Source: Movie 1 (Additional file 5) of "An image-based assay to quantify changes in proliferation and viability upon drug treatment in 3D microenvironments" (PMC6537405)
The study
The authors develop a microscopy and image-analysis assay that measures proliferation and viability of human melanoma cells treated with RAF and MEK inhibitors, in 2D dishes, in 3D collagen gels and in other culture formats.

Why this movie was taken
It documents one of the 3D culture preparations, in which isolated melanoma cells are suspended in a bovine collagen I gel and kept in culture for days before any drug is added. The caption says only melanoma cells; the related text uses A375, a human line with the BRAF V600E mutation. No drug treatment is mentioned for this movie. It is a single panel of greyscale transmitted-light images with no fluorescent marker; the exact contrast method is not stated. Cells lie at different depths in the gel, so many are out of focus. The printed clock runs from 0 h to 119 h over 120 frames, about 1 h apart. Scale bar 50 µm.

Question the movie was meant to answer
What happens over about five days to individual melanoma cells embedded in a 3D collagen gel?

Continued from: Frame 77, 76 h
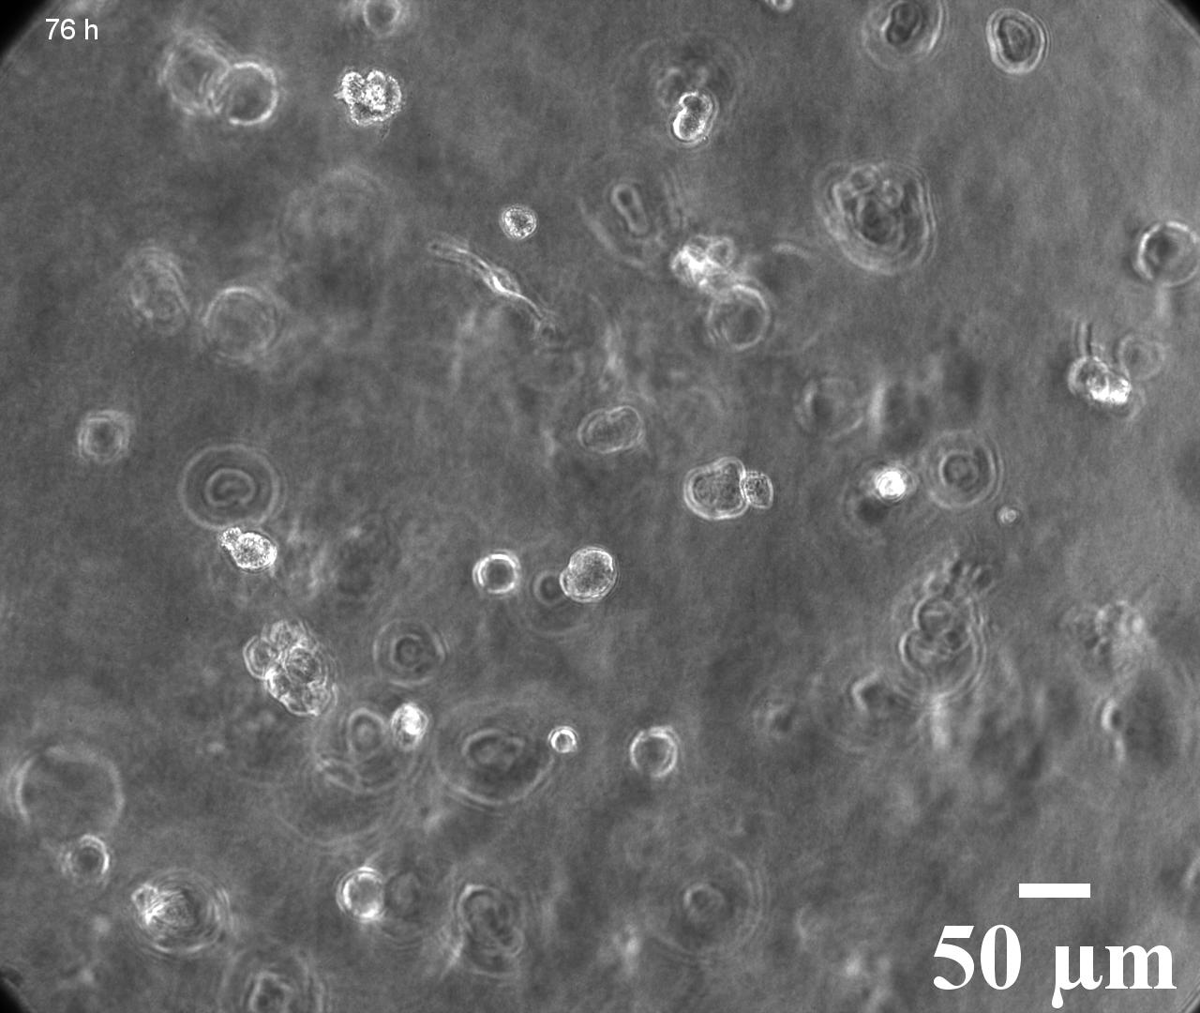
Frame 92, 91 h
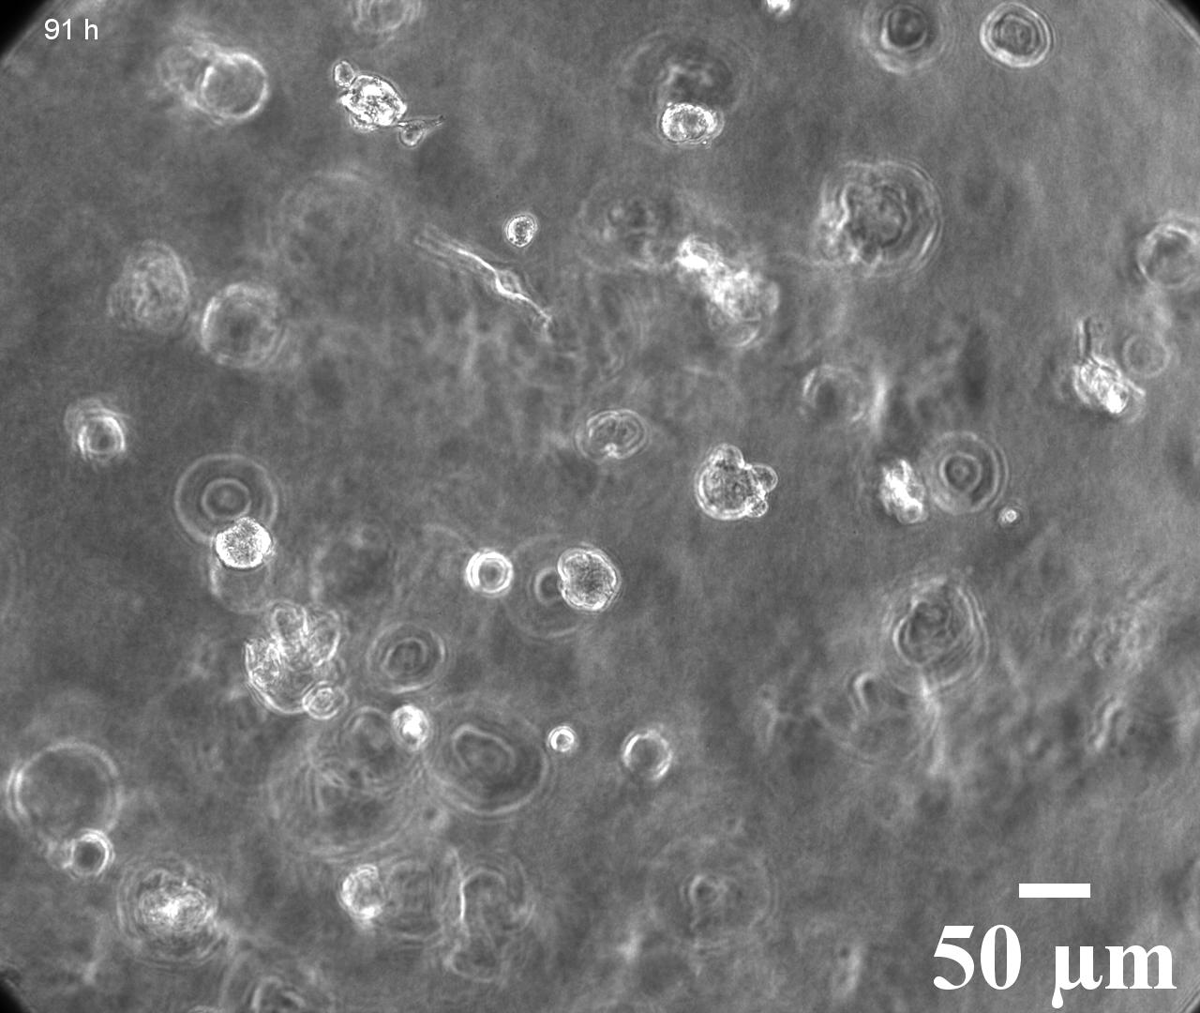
The melanoma clusters are now cycling between loosening and compacting, and one has begun to release a cell into the collagen. The middle cluster re-forms lobes by 78 h and ends as a rounded mass edged with small ones. The pair below it becomes lobed at 78 h, turns irregular and elongated, then rounds again by 91 h. The tightening I described was therefore reversible, probably a shifting balance between cell–cell adhesion and actomyosin tension. The two-lobed cluster above the left colony curls up at 84 h and is one granular sphere by 86–88 h.

The left colony grows wider with petal-like lobes, suggesting continued division, though flattening could contribute. The upper-left cluster puts out a thin process at 77–78 h and a beaded point by 84 h; at 90 h a cell body emerges there, and at 91 h it is teardrop-shaped with its own fine process, joined to the colony by a stalk. That looks like a cell leaving by protrusion, not just a probe.

The bright body I suspected was dying reopens into a lobed cluster, so reversible contraction is likelier, although fragmentation remains possible. The polarised cell stays bipolar without clear migration, and several small round cells remain single, perhaps arrested or dead.

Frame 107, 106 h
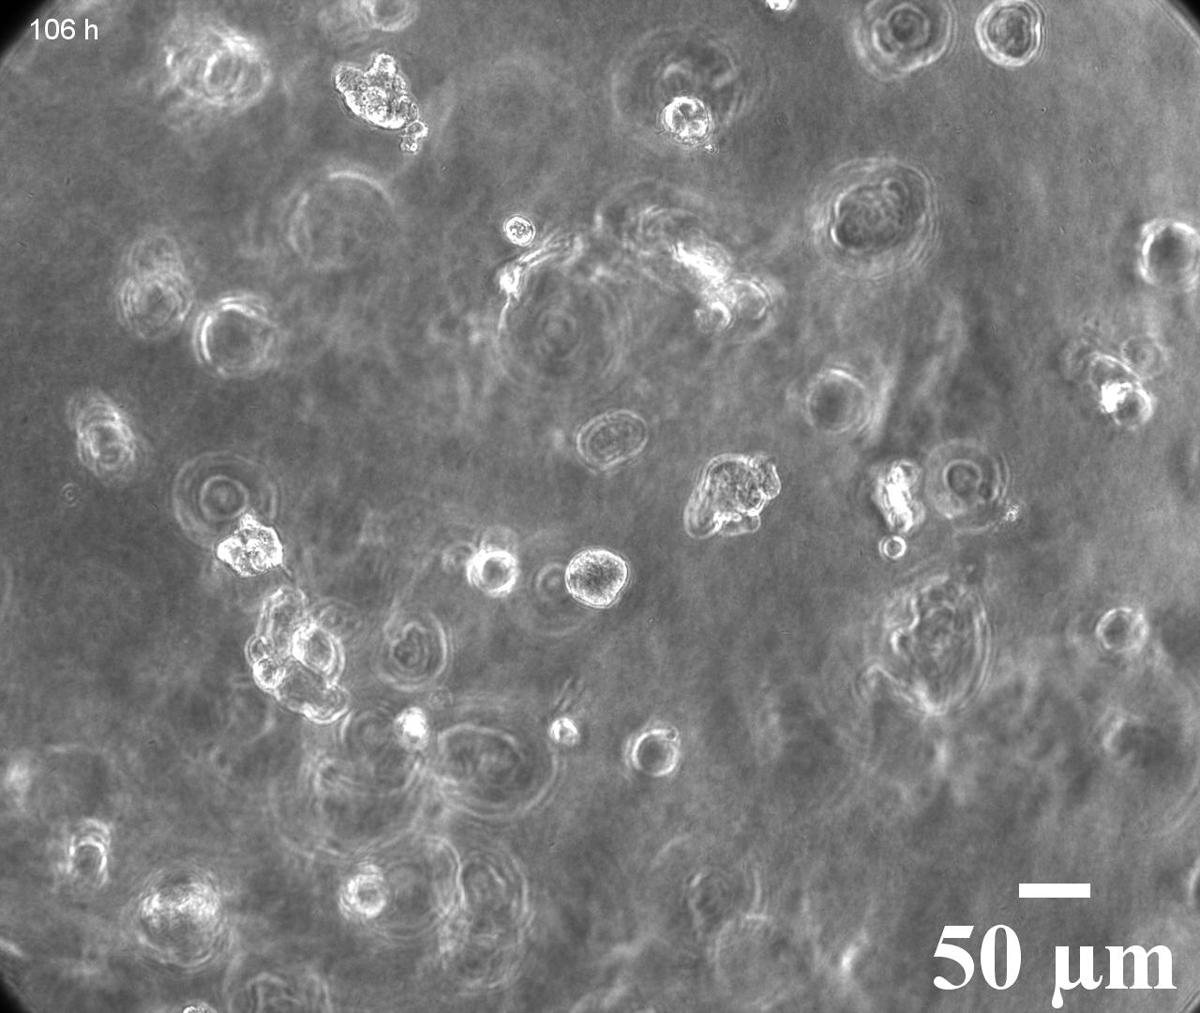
The melanoma cells keep their protrusions and colony shapes in turnover, with limited net invasion. The polarised cell draws its lower process into the body by 93–94 h, shortens its long one by 98 h, then builds a new process past its small round neighbour by 101 h and another on nearly the opposite side by 104–106 h. Its axis turns roughly 90° while the body stays within about 10 µm, so polarity is being reset, probably by actomyosin retraction and fresh Rac-driven protrusion.

The cell that emerged from the upper-left colony loses its stalk and is a separate round body, about 18 µm wide, by 94 h. It sends out two short processes at 102 h and turns lobed at 106 h, but stays beside its colony: detachment without onward migration. The small bright cell below the middle also starts to extend, from about 102 h.

The middle cluster compacts by 98 h, then pushes out a broad lobe by 100–101 h; the pair below it compacts into a granular sphere. The left colony elongates toward the formerly spherical cluster above, which turns angular and sends a fine projection its way; contact is uncertain. A small round body separates from the granular cluster right of the middle between 97 and 98 h, either a shed cell or a fragment. No division is unambiguous here.

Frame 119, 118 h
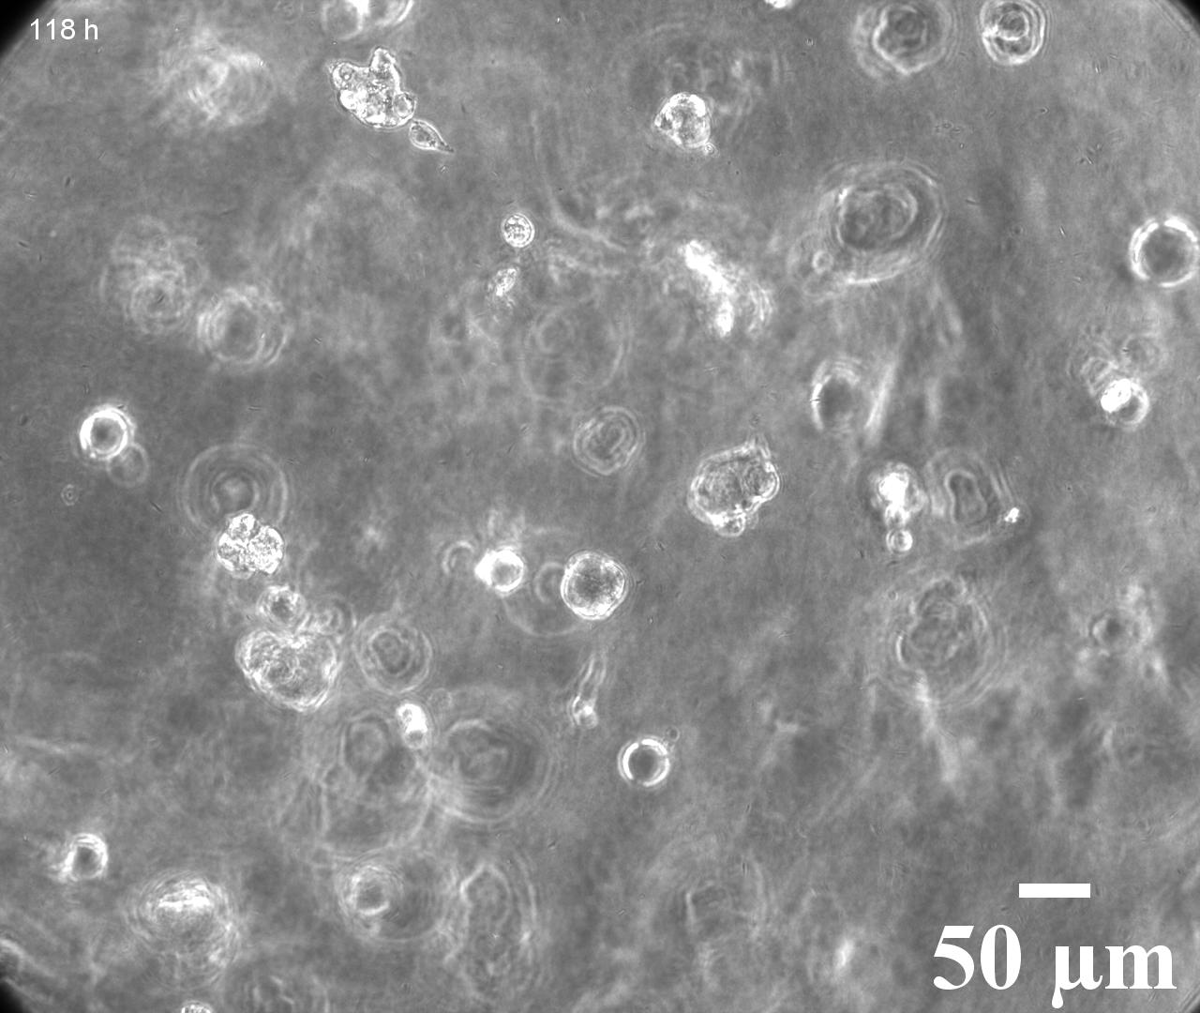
The melanoma cells end the five days mostly as contracted colonies, while the most protrusive cell dies and others take up protrusion. The polarised cell keeps both processes until 113 h; at 114 h they are gone, its outline has broken up, and small vesicles lie scattered around a bright core. By 118 h only a ragged remnant is left, while the small cell beside it stays intact. This fits apoptotic blebbing and disassembly into apoptotic bodies, which label-free imaging of melanoma cells also detects (PMC10563152), rather than mitotic rounding or retraction; without a caspase or membrane marker, lytic death is not excluded.

The left colony shortens into a compact, heart-shaped mass by 110–112 h, leaving a small round lobe between it and the cluster above, whose fine projection has withdrawn by 108–109 h. Actomyosin contraction and cell–cell adhesion probably drive this, so the approach did not become a visible merger.

The cell that left the upper-left colony is smooth and round at 107–112 h, blebs at 113 h and is spindle-shaped by 115–118 h, so it is alive and repolarising. The small bright cell below the middle lengthens its process to about 50 µm and its body moves about 20 µm along it, turning two-lobed at 114–116 h, perhaps by blebbing or division.

Overall, many single cells formed colonies, with sporadic, inefficient invasion and at least one death.

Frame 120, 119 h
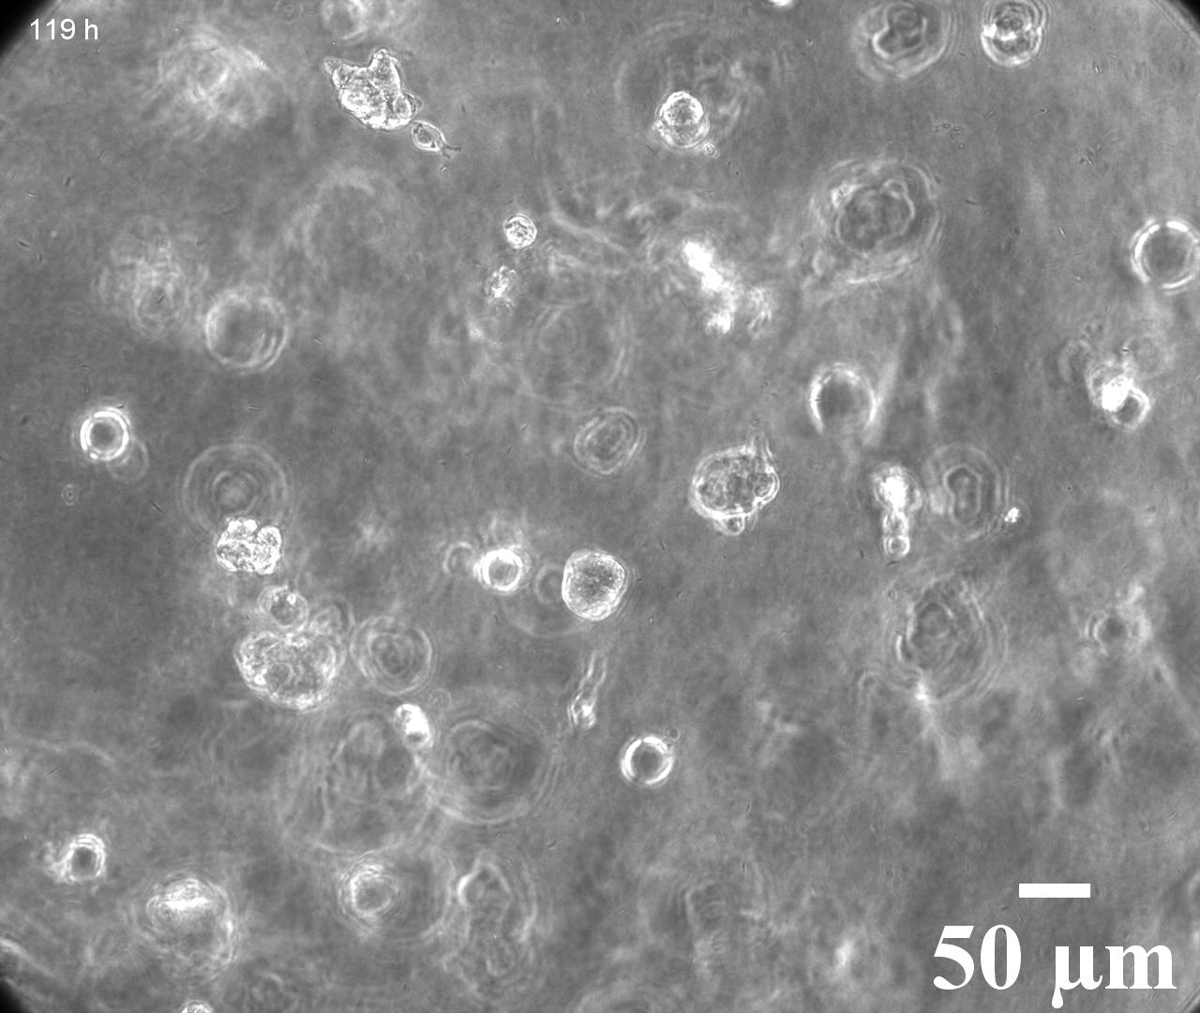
The melanoma colonies keep remodelling their edges in the last hour, without a clear new division or net migration. The spindle-shaped cell beside the upper-left colony rounds slightly while its single tip becomes two fine branches, and the colony itself turns more angular. This probably reflects fresh actin-driven protrusions testing collagen fibrils, and it strengthens the case that the small cell is viable. The middle cluster also keeps a thin projection.

The formerly polarised cell remains a ragged granular remnant without a continuous outline or any new process. That is what a cell that has fallen apart would leave, and it makes lasting retraction unlikely, though the form of death stays open without a marker. The granular cluster right of the middle now shows small lobes between its main body and the round one below, so that body may not be fully detached; blebbing or fragmentation is still possible.

The large left colony and the persistent single cells barely change, which fits growth and invasion playing out over many hours.

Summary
Single melanoma cells, probably A375, use collagen as a scaffold for two competing programmes: division into colonies, and actin-driven protrusion. BRAF V600E signalling through ERK probably drives the first, while integrin grip and actomyosin power the second; the movie labels none of these. At 0 h the cells are round and mostly single. The first clear doublets form by 10–11 h without prior spreading, third bodies appear at 25 h on the left and 30 h in the middle, and another cell divides only at 56–57 h, so cycling is unsynchronised. By 119 h the largest in-focus colonies are about 45–70 µm across, against roughly 20 µm for the starting cells. Colony shape is not fixed: clusters compact by 74–76 h, reopen at 78 h and compact again later, probably as cell–cell adhesion and cortical tension shift. One cell is briefly a spindle at 17–20 h, polarises again from 36–41 h, spans about 100 µm by 76 h and re-aims its processes by 106 h, but hardly travels, then fragments between 113 and 114 h. Another cell emerges from the upper-left colony at 90 h, separates by 94 h and stays beside it.

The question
Many embedded cells survive and divide in place, building compact, probably clonal colonies; some stay single, and a few extend into the collagen with little net migration. The movie answers this partly. Growth is clear for the middle cell (single at 0 h, at least three lobes at 31 h, a large cluster at 61 and 119 h) and the left colony (single at 0 h, three bodies at 25 h, many-lobed at 61 h). Protrusion is clear at 61 and 106 h, and one death is clear by its shape at 114 h. Total cell number, division rate and the frequency of death are not: lobes overlap in depth, adhesion hides boundaries, and no marker reports viability. Without drug or a 2D comparison, it shows only baseline behaviour.

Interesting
1. The small cell beside the polarised one is still single at 119 h while neighbours form colonies. It shifted about 25 µm early on and widened from about 18 to 23 µm, keeping an intact outline, so it is more likely slow-cycling or arrested than dead; a quiescent subset might matter for drug tolerance. That it did not visibly divide is fairly certain, its state unknown. A FUCCI cell-cycle reporter with a viability dye would distinguish these.

2. Colonies repeatedly loosen and compact. This could reflect a reversible balance between cadherin adhesion and contractility; A375 spheroids raise N-cadherin (PMC10814891). The shape changes are clear, the mechanism a guess, and rotation or cell movement within a colony could contribute. Blebbistatin or N-cadherin blockade, with 3D membrane imaging, would test it.

3. The polarised cell rebuilds processes along new axes without advancing, then breaks up within an hour into a core and scattered vesicles, probably by apoptosis. Its traction or matrix cleavage may be insufficient for its body to pass the pores. In other melanoma cells MT3-MMP restrains MT1-MMP-driven collagen invasion and favours compact nodular colonies (PMC3229567), which could also apply here. I am confident about the poor migration and the death, not their causes or any link between them. Varying collagen density, inhibiting MMPs, tracking fibrils and adding a caspase reporter would help.

